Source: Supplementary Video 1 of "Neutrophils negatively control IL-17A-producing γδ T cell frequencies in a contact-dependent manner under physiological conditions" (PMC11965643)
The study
The authors use mice lacking mature neutrophils (Mcl-1 f/f; LysM-Cre) and co-cultures to ask whether and how neutrophils influence γδ T cells without infection.

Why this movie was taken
To watch individual cells of the two types together in one chamber. γδ T cells (green) were sorted from cervical lymph nodes and spleen of neutropenic mice and mixed 1:1 with neutrophils (red, Vybrant dye) grown from wild-type mouse bone marrow. The medium contains the activators PMA and calcium ionophore, plus Brefeldin A. DAPI (blue) in the medium marks dead cells. The grey background appears to be transmitted light. Single field, confocal microscope, 63x objective, 37 °C; the text gives one image every 2.5 min for 200 min. No clock or scale bar is seen in the frames supplied, and the file's frame count does not clearly match that duration.

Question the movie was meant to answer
How do γδ T cells and neutrophils behave over time in shared culture, do they touch, and does either type's survival relate to such encounters?

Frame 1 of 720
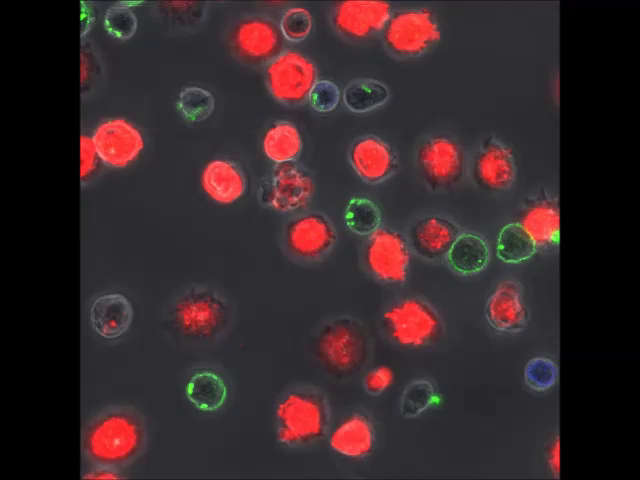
This chamber pairs γδ T cells, lymphocytes that make cytokines quickly, with neutrophils, short-lived phagocytes that kill with oxidants, proteases and, at times, released chromatin. PMA activates protein kinase C and the ionophore raises calcium, so T cells are driven without antigen; the same drugs strongly trigger the neutrophil oxidase. Brefeldin A blocks ER-to-Golgi transport, so newly made cytokines should largely stay inside, and contact, oxidants or granule contents become likelier routes of influence. The test is whether meeting a neutrophil changes the survival of either cell.

Most cells of both types still exclude DAPI, so their membranes are intact. Several γδ T cells carry their label as a thin rim with bright patches, while others keep only a cap or a few spots, probably a surface label being clustered or internalised. Many Vybrant-loaded neutrophils have ragged, ruffled edges, consistent with activation, and one is a cluster of vesicles or blebs, probably dying although DAPI-negative. Some γδ T cells already abut neutrophils, but at this density chance could explain that. One DAPI-positive cell bearing γδ T-cell label lies against a neutrophil; it was dead before filming, so the cause is unknown. Another dead cell, lacking clear label, lies apart from any neutrophil in view.

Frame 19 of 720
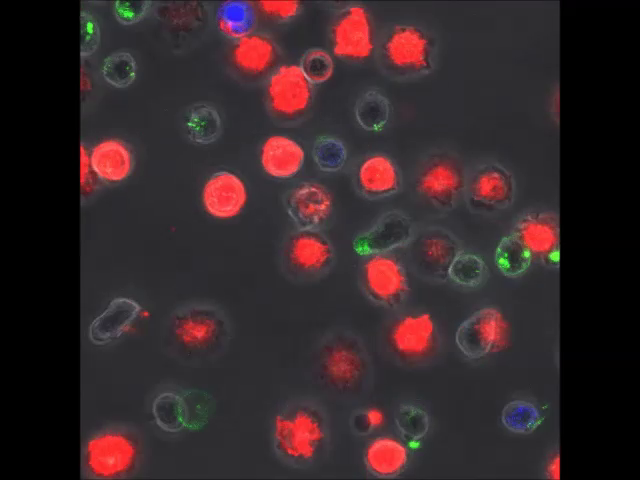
The PMA- and ionophore-driven γδ T cells are polarising, and none has visibly died. The clearest one has swept its label from an even rim into a knob at one end and stretched out, all while staying beside the same neutrophil. This resembles capping, in which actomyosin flow in the cortex carries cross-linked surface molecules to the rear (uropod). A second T cell near a neutrophil has lost much of its rim signal, and a third has gathered its label into patches, probably by clustering or internalisation. Both pairs persist and both T cells exclude DAPI, so contact this long has not killed them.

A weakly Vybrant-marked cell blebbed, then became smooth and elongated, and the vesicle-like neutrophil also looks smoother. My earlier reading of that neutrophil as dying is therefore weaker, and the "unlabelled" dead cell now shows γδ label at its edge. The first dead T cell has separated from its neutrophil, probably passively. A DAPI-bright, Vybrant-bearing cell entered at the field's edge as the view shifted, so its death was not witnessed.

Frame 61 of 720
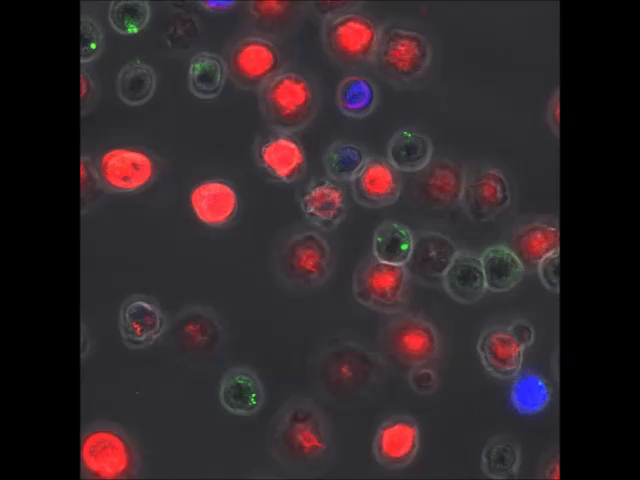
The first death in view strikes a small cell with only a Vybrant rim, which touched a neutrophil earlier. It excludes DAPI, then admits it faintly once separated, and stains strongly by now, so its membrane failed progressively. It is probably a shrunken neutrophil, though a lymphocyte with acquired dye is possible. Contact came first, but one case cannot show cause. What appears to be the already dead T cell near the right-hand neutrophils goes abruptly from dim to intense DAPI, probably as its membrane or chromatin opened further.

The capped T cell soon rounded up and its knob broke into patches, so its polarity was transient. It also drew away from its neutrophil for several minutes and is now back, pressed flat against it and still excluding DAPI, so the contact is intermittent rather than a lasting hold. Two other living T cells have met and stayed together, one beside a faint neutrophil. Several T cells lose label, consistent with internalisation or shedding, though bleaching could contribute.

Many neutrophils have lost their ragged edges and show Vybrant concentrated centrally, perhaps from spreading or a focus shift. One neutrophil repeatedly elongates and now contains dark, possibly vacuolar, spaces.

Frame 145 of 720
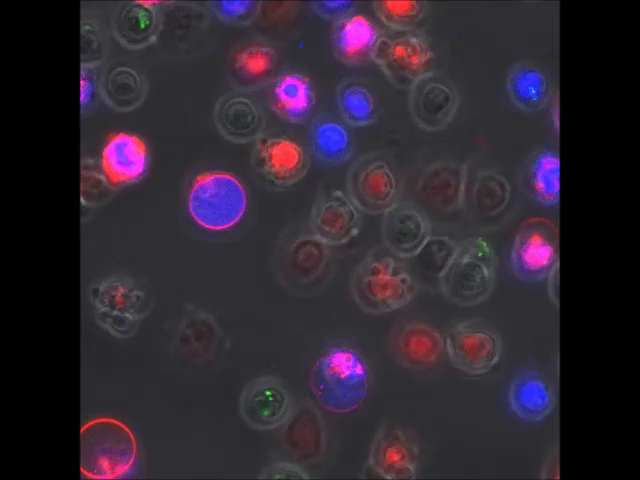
Neutrophils now die in a wave, probably driven mainly by PMA and ionophore, since several collapse without visible T-cell contact. In two, a Vybrant-excluding space enlarges and then fills with DAPI, so the "vacuolar" spaces I noted earlier were more likely swelling nuclei. Others balloon: the plasma membrane lifts into a thin Vybrant rim around a collapsed remnant, with DAPI dim or filling the interior. In one, the change follows a long rounded phase, then comes within one or two 2.5-min images. DAPI throughout the cell suggests decondensed chromatin mixing with cytoplasm, as in NETosis, but no released DNA is visible and swelling necrosis is also possible. In other work PMA alone produced NETosis at about 1.5 h, whereas an ionophore made neutrophil membranes porous within about 15 min (PMC5423591), so calcium entry may explain much of this early wave. Some neutrophils bleb while still excluding DAPI, perhaps an apoptosis-like course.

No clearly intact γδ T cell is seen to die. The formerly capped one touches its neutrophil on and off, presses against it again after it has begun to bleb, then moves on to a faint neutrophil; all three stay DAPI-negative. A T-labelled cell already faintly DAPI-positive stains fully after leaving its neighbouring neutrophil; another enters view already dead.

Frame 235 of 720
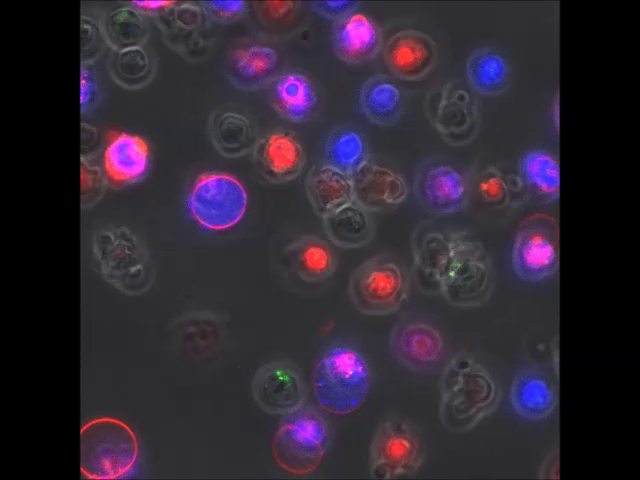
Neutrophils keep dying one by one, through at least two courses. In the fast one, a dim, spread neutrophil loses the γδ T cell that touched it at the start of this interval, which moves off about a cell's width; about 5 min after that contact the neutrophil abruptly lifts its plasma membrane into a balloon and its remnant takes up DAPI, which then grows more diffuse. Contact preceded this lysis but had ended, so it neither proves nor excludes an effect. Older balloons have barely changed and still hold their DAPI inside a Vybrant rim, which favours swelling lysis or stalled NETosis over DNA release. In the slower course, a flattened neutrophil contracts, then admits DAPI; another stains gradually.

Two more flattened neutrophils shrink into compact, Vybrant-bright bodies while DAPI-negative, perhaps losing adhesion. A γδ T cell lay against one for roughly 10 min and had moved off as it shrank; the other had no T cell visible against it, so T-cell contact seems unnecessary.

Labelled γδ T cells still exclude DAPI, including those touching dying neutrophils and one that moved between them. One unlabelled cell, possibly a T cell that lost its label, wrinkles and blebs after nearing a dead cell; its identity and cause are uncertain.

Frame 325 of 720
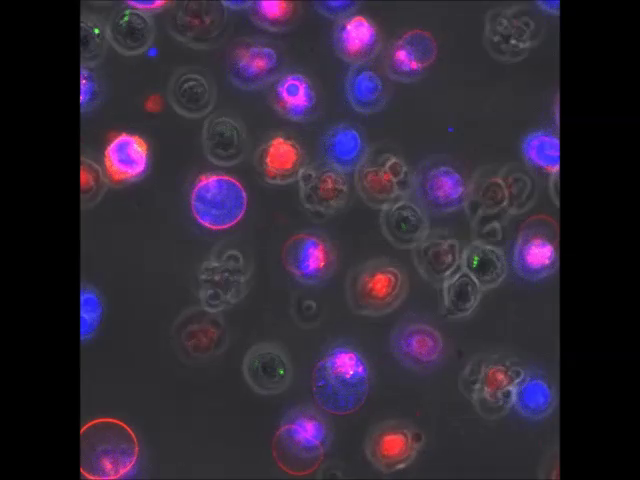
Neutrophils are still being lost while the labelled γδ T cells survive. One bright, rounded neutrophil ruptures early: its membrane lifts into a balloon and DAPI stains the remnant, with no T cell visible against it. A compact neutrophil from my last note first dims and spreads as the same T cell briefly touches it again; the T cell withdraws, DAPI enters on one side, and only later does a clear balloon show. Permeability before full swelling is expected if water enters through a failing membrane. Neither visibly releases DNA.

Other neutrophils bleb vigorously, and one compact Vybrant-bright body becomes several dim ones, all DAPI-negative. This resembles apoptosis, unproven without a caspase or phosphatidylserine marker.

The most lasting pairing forms around a faint neutrophil that had been blebbing. T cells with γδ label stay pressed to it along flattened junctions, and by now one trails a pointed tail away from the contact, as a polarised lymphocyte would. A further T cell leaves two blebbing neutrophils and joins them. The neutrophil becomes smoother, and all stay DAPI-negative, so sustained contact kills neither side here. Label spots reappear in apparently unlabelled round cells, so some "label loss" I described earlier was probably spots leaving the focal plane.

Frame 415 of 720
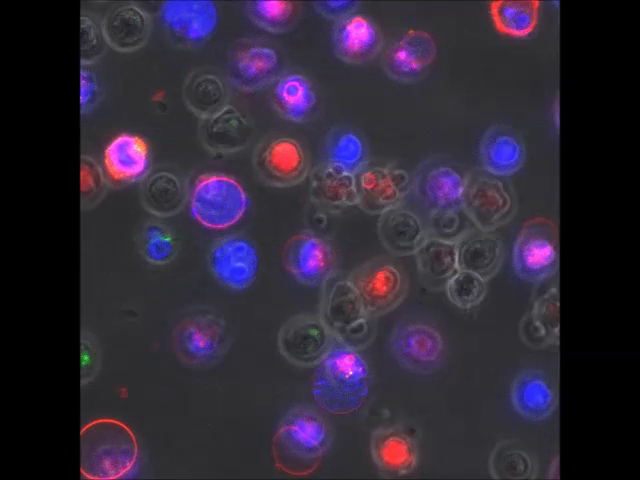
The first probable death of a γδ T cell within view occurs here. A T-labelled cell arrives intact beside a corpse that carries little or no Vybrant. It then shrinks, its label narrows to a band, and DAPI fills two compact lobes. Condensation with shrinkage suggests apoptosis followed by membrane failure, quite unlike neutrophil ballooning. No living neutrophil visibly touches it, but its earlier contacts are unknown, and tracking at the field edge is imperfect. The corpse drifts the same way, so flow probably explains much of the T-cell "movement" I noted before.

Neutrophils still die in different ways. A dim, spread one abruptly becomes a broad, DAPI-filled body, consistent with decondensed chromatin. Another gathers its Vybrant centrally, admits DAPI there and fades to a ghost without ballooning, with no T cell against it.

Other labelled T cells stay DAPI-negative, including one that meets and keeps touching a blebbing neutrophil, so contact with a dying neutrophil is not promptly lethal.

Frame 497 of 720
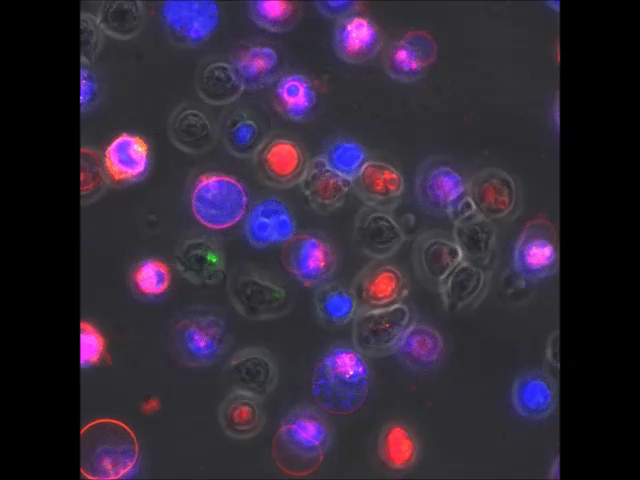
A second labelled γδ T cell probably dies here, this time beside a DAPI-negative, Vybrant-bright neutrophil. Still intact, it settles beside that neutrophil, admits DAPI faintly, then shrinks around a compact DAPI-filled nucleus. The neutrophil keeps its membrane intact and rounded form. The order fits contact-related injury, perhaps from oxidants or granule proteases, but prolonged drug stimulation alone could also cause it, and neighbouring cells make tracking imperfect.

Other T cells stay DAPI-negative. One touches a DAPI-filled corpse, then leaves and stretches with its label at one tip; another becomes ragged and blebbed, perhaps an early injury. A probable T cell leaves the neutrophil group, elongates and bends, and travels opposite to the earlier T-cell corpse. Active crawling therefore contributes more to movement than my last note implied.

No neutrophil in view clearly lyses now. One blebbing neutrophil becomes smoother and compact while its partner keeps blebbing, so blebbing need not lead promptly to rupture.

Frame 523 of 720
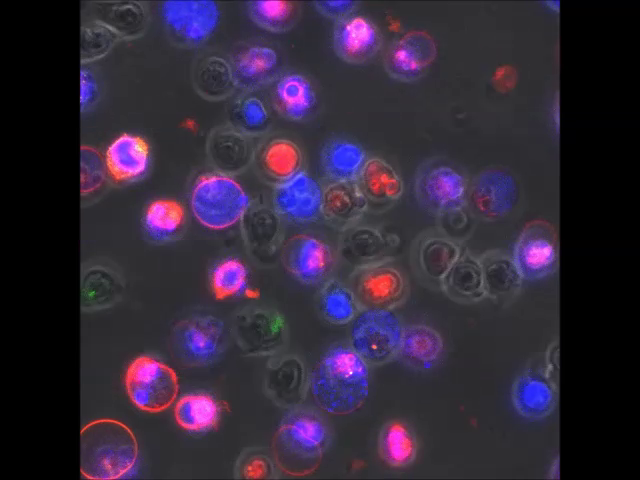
Neutrophil lysis resumes, with three cells admitting DAPI and no labelled T cell visible against any of them at that moment. The clearest case is a flattened, vacuolated cell carrying little Vybrant beside a bright neutrophil. It appears to be the blebbing neutrophil that a γδ T cell had kept touching in the preceding half hour or so, though that contact ended well before lysis. It rounds up, DAPI stains separate peripheral lobes, and the stain then spreads through nearly the whole cell. Lobes followed by diffuse filling suggest nuclear swelling and chromatin decondensation, as in NETosis, though no DNA visibly escapes. A faint neutrophil farther out swells, its Vybrant gathering on one side, and then fills evenly with DAPI, while an isolated, compact, Vybrant-bright one stains gradually without ballooning. Drug stimulation is therefore probably enough for the isolated cell; for the vacuolated one an earlier, delayed effect of contact cannot be excluded.

No labelled T cell visibly dies. The ragged T cell I thought injured soon looks smoother and still excludes DAPI, so that change was probably reversible ruffling or blebbing. Label appears and then vanishes in an apparently unlabelled cell, again consistent with spots crossing the focal plane. Several corpses shift while adherent ones stay put, so passive drift still confounds T-cell motility and encounters.

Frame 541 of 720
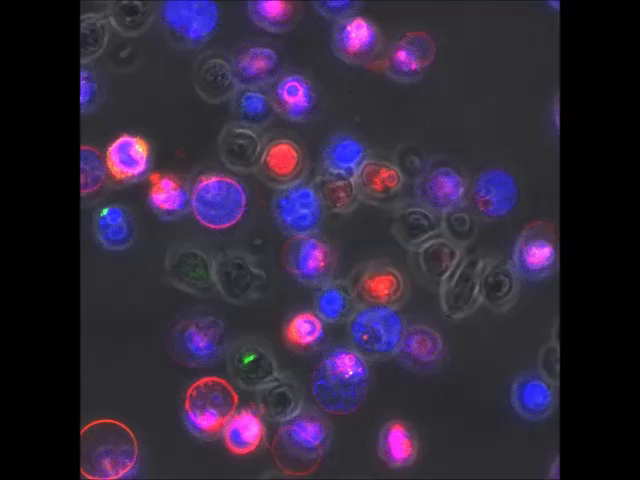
Labelled γδ T cells keep their membranes closed while they move and pair with other living cells. One enters from the edge quickly, in the direction loose corpses are drifting, then halts and comes to touch an unlabelled, lobed cell, perhaps a T cell, as those corpses travel on. Another moves with the drift, then turns back against it, so active crawling or adhesion probably adds to flow. Its label goes from a cap at the edge to almost invisible, then to a bright compact bar; clustering, rotation or a focus change could each explain this. Both exclude DAPI beside dead neutrophils.

A ballooned corpse apparently rolls, since its remnant shifts to the opposite side, and lodges against another corpse. No new neutrophil clearly lyses. The outlying cell already admitting DAPI stains more evenly, and a blebbing neutrophil smooths while still excluding it. A T-labelled cell with separate DAPI-filled lobes appears near the edge; its death was not witnessed and cannot be tied to contact.

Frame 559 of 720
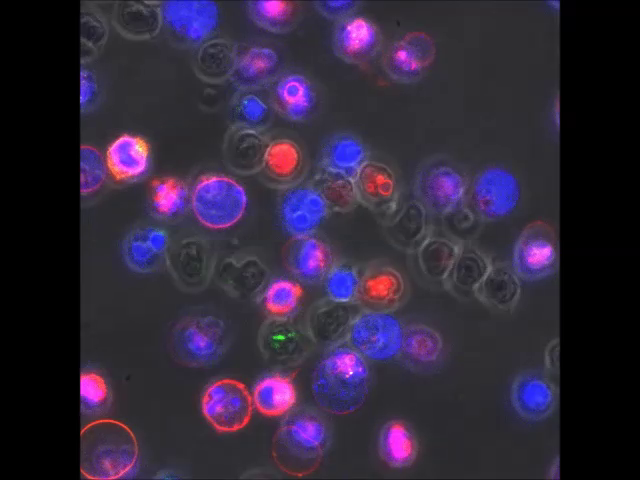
Living T cells keep remodelling their cortex and swapping neighbours, and none visibly dies. The lobed cell I called a possible T cell draws out into a long body with a knob at one end, then shortens into a two-lobed form. Faint γδ-label spots appear in it, which supports T-cell identity, and the shape cycle suggests actomyosin-driven polarisation. Its labelled partner gathers label on one side, loses most of it from view and separates, so their contact was brief; it now lies against a T-labelled corpse and still excludes DAPI.

The T cell with the bright bar shows it split into spots and then bar-like again, so rotation or focus is likelier than stable clustering. It passes ballooned neutrophils and settles beside another dead one, DAPI-negative throughout. Nearby corpses also shift, some rotating, so drift probably contributes to these meetings.

The remaining Vybrant-bright neutrophils stay DAPI-negative, with no new lysis. Another dead neutrophil enters at the edge, its death unseen.

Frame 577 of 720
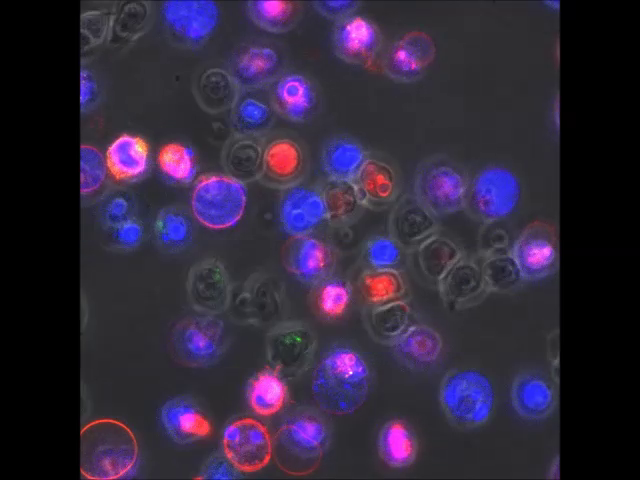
Living γδ T cells keep reshaping and changing neighbours without losing membrane integrity. The one that lay against a T-labelled corpse separates from it and ends with its label gathered at one edge. That contact did not promptly kill it. The T cell with the bright bar first moves with the drift, then partly returns as its label breaks into patches along one margin. Adhesion or crawling probably competes with flow.

The lobed, probable T cell balloons out a narrow-necked knob, then flattens with a curled lobe on its other side, as expected from cortical contraction and blebbing, or from rolling. Its γδ spots are no longer visible, so its identity stays tentative.

An unlabelled living cell leaves a DAPI-filled corpse, which floats away, and settles against a Vybrant-bright neutrophil whose near side flattens, suggesting a real contact. Both exclude DAPI. No neutrophil newly lyses, and one blebbing neutrophil smooths again. Another T-labelled corpse enters from the edge already DAPI-positive, its death unseen.

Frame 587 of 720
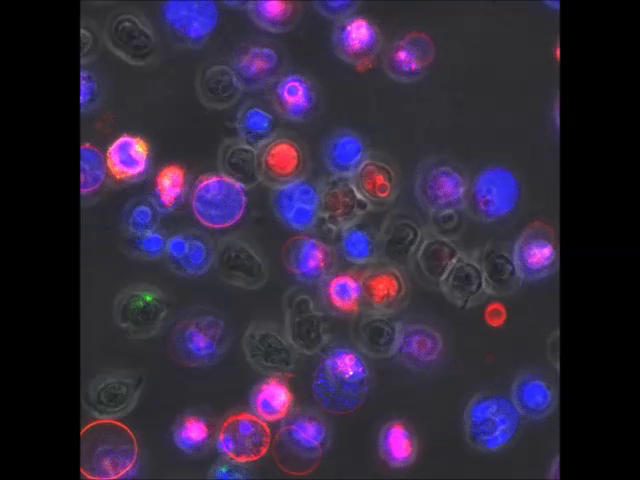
Living γδ T cells keep changing shape and neighbours with their membranes closed, and no cell visibly goes from excluding to admitting DAPI. The T cell that had its label in broken patches now shows almost none and has become broader and flatter, consistent with rotation or spots leaving focus. Another T cell, bright along one margin, lies farther toward the edge. It may be the one last seen with label at one side, but the jump and a new unlabelled neighbour make that uncertain. The lobed, probable T cell draws out again with a knob at one end, supporting a repeating contractile shape cycle.

The unlabelled cell that had settled against a Vybrant-bright neutrophil pulls away, and the neutrophil's flattened side rounds up. Both exclude DAPI, so this contact was brief and not promptly lethal. Nearby, a dim neutrophil blebs more vigorously again, still DAPI-negative. A small Vybrant-rimmed body appears alone, perhaps a membrane vesicle shed by a neutrophil. Loose corpses bunch together, again probably by drift.

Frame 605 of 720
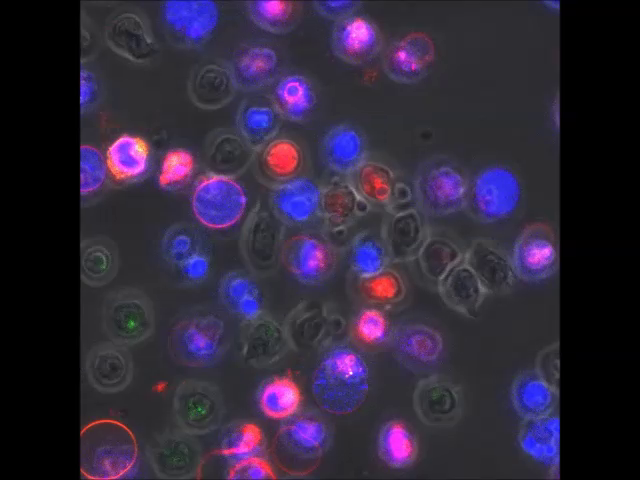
Living γδ T cells keep remodelling and moving while excluding DAPI, and no neutrophil newly lyses. The broad T cell that had almost lost its label shows spots at one margin again, then more dispersed ones, so rotation or focus explains the loss better than shedding. A DAPI-filled, two-lobed corpse drifts up against it without prompt harm. More T-labelled living cells gather on that side, at least one new from the edge; influx and reappearing label probably both contribute.

An unlabelled living cell first rounds up, then elongates and shifts against the corpses' drift to lie near a ballooned neutrophil, suggesting active crawling. The lobed, probable T cell rounds, then carries its knob on another side, which fits renewed blebbing or rolling.

The cell that had pulled away from the Vybrant-bright neutrophil touches a ballooned corpse, then leaves. It may be the living T-labelled cell now farther out. One dead neutrophil also separates from a living neutrophil, which still excludes DAPI.

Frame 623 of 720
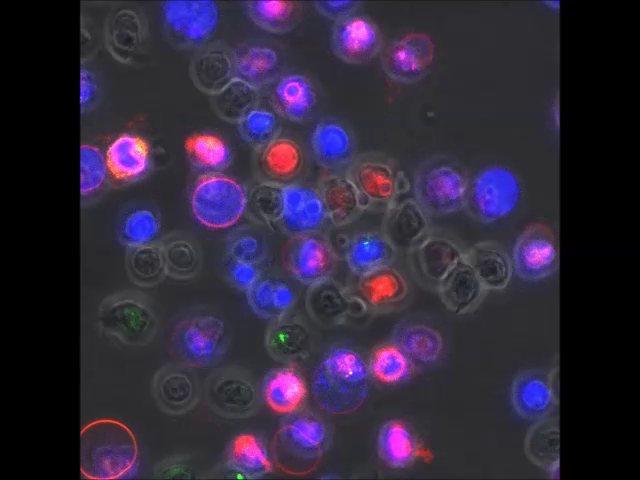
Live cells, mostly labelled or probable γδ T cells, keep crawling and reshaping, and no cell newly admits DAPI. An elongated, apparently unlabelled cell rounds up and wedges between a ballooned neutrophil and a DAPI-filled corpse, still intact, so crowding against dead cells does not promptly injure it. Another moves across the drift of the loose corpses to meet a second living cell, which favours crawling. A labelled T cell holds its place while stretching and ruffling, whereas another travels with the drift, its dim label resolving again into bright spots. The lobed, probable T cell flattens, then rounds with its knob restored.

Two living cells also meet near the edge, but one arrives in step with a corpse, so flow probably brought it.

The corpse near a Vybrant-bright neutrophil now shows a γδ-label spot again. Followed back, it is apparently the first T cell seen to die, which drifted here after its death, so its place beside this neutrophil says nothing about what killed it. That neutrophil changes outline and its blebbing neighbours persist, all DAPI-negative. Torn or trailing Vybrant-stained membrane shifts around already dead neutrophils, so this is not fresh lysis.

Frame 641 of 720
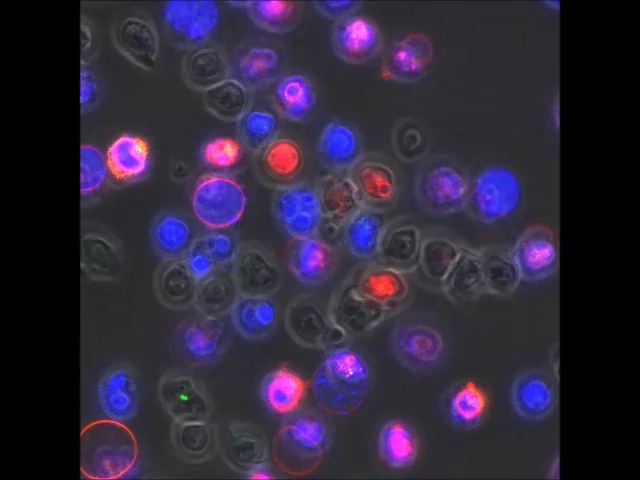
Living T cells keep crawling and exchanging contacts, and no cell newly admits DAPI. The cell that had wedged between a ballooned neutrophil and a corpse slips out, settles among other living and dead cells, and shows faint γδ label. It was therefore probably a T cell all along, uninjured by that crowding. Beside the Vybrant-bright neutrophil, the lobed, probable T cell first keeps only its knob toward it, as a labelled T cell moves in alongside; by the end one of these two is pressed broadly along the neutrophil's side. They come too close together to say which. All exclude DAPI, while the corpse previously there separates. A cell far from any living neutrophil draws out into a pear shape with a narrow tip, so polarisation does not need that contact.

A labelled T cell joins neighbours moving in the same general direction as nearby corpses, suggesting flow, and its diffuse label now appears as one spot. Living cells still surround a faint neutrophil. A dim neutrophil blebs heavily without lysing; a small unlabelled body leaves its bright neighbour, perhaps a shed fragment. One lobed corpse enters already DAPI-positive.

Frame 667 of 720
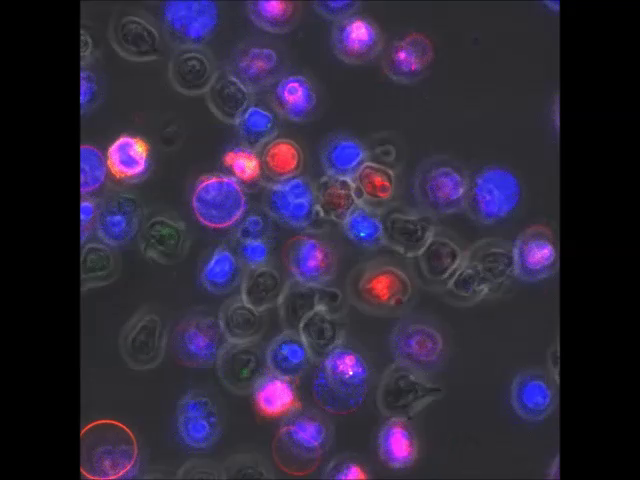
Living cells keep polarising and exchanging neighbours, and no cell newly admits DAPI. The probable T cells that had pressed on the Vybrant-bright neutrophil, from more than one side, all withdraw, leaving it alone, broader and still DAPI-negative, so even broad contact there was temporary and did not promptly harm it. The faint neutrophil behaves differently: probable T cells remain against it along a flattened junction, one with its pointed tail turned away, and all of them still exclude DAPI. Brief and long-lasting contacts therefore coexist.

A cell from the first group then draws out a sharp tip, consistent with a uropod, and appears to crawl quickly to lie beside a dead neutrophil; tracking across the jump is uncertain.

A labelled T cell also moves fast to a Vybrant-bright corpse and stays intact, but a two-lobed corpse bearing a γδ-label spot reaches the same corpse, so drift may contribute. A dead neutrophil rolls against a rounded, living one, which keeps excluding DAPI, while another floats out of view.

The dim neutrophil still blebs without lysing. New T-labelled cells enter from the edge, one already DAPI-positive, its death unseen.

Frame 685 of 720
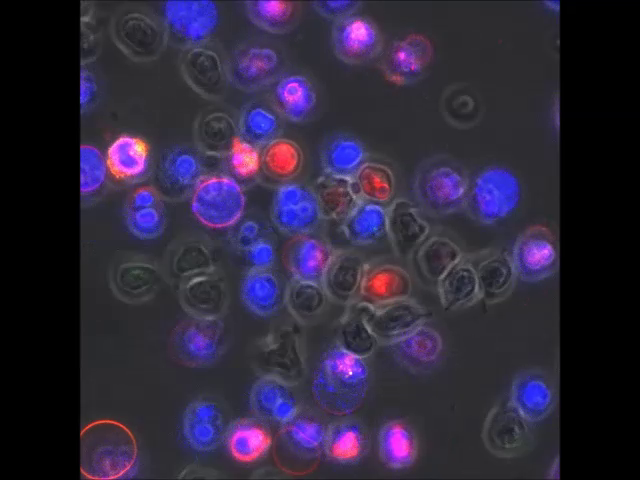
Living cells, mostly probable γδ T cells, keep crawling and regrouping, and no cell newly admits DAPI. Their cluster beside a ballooned neutrophil breaks up. One member ends pressed against the previously isolated Vybrant-bright neutrophil, and another stretches out just beyond it; the neutrophil becomes more compact but stays intact, so contact resumes without prompt harm. A third, possibly the T cell with the label spot, spreads into a ragged, ruffled form while excluding DAPI, which resembles active protrusion more than lysis.

The tipped cell has apparently retracted its uropod, left its dead neighbour and rounded up beside another corpse, so that polarity was brief.

Neighbouring loose corpses now move in different directions, so my picture of one shared drift was too simple; local eddies or pushing by crawling cells probably contribute. The dim neutrophil still blebs, and a small unlabelled body has floated free, perhaps the fragment seen earlier near its bright neighbour.

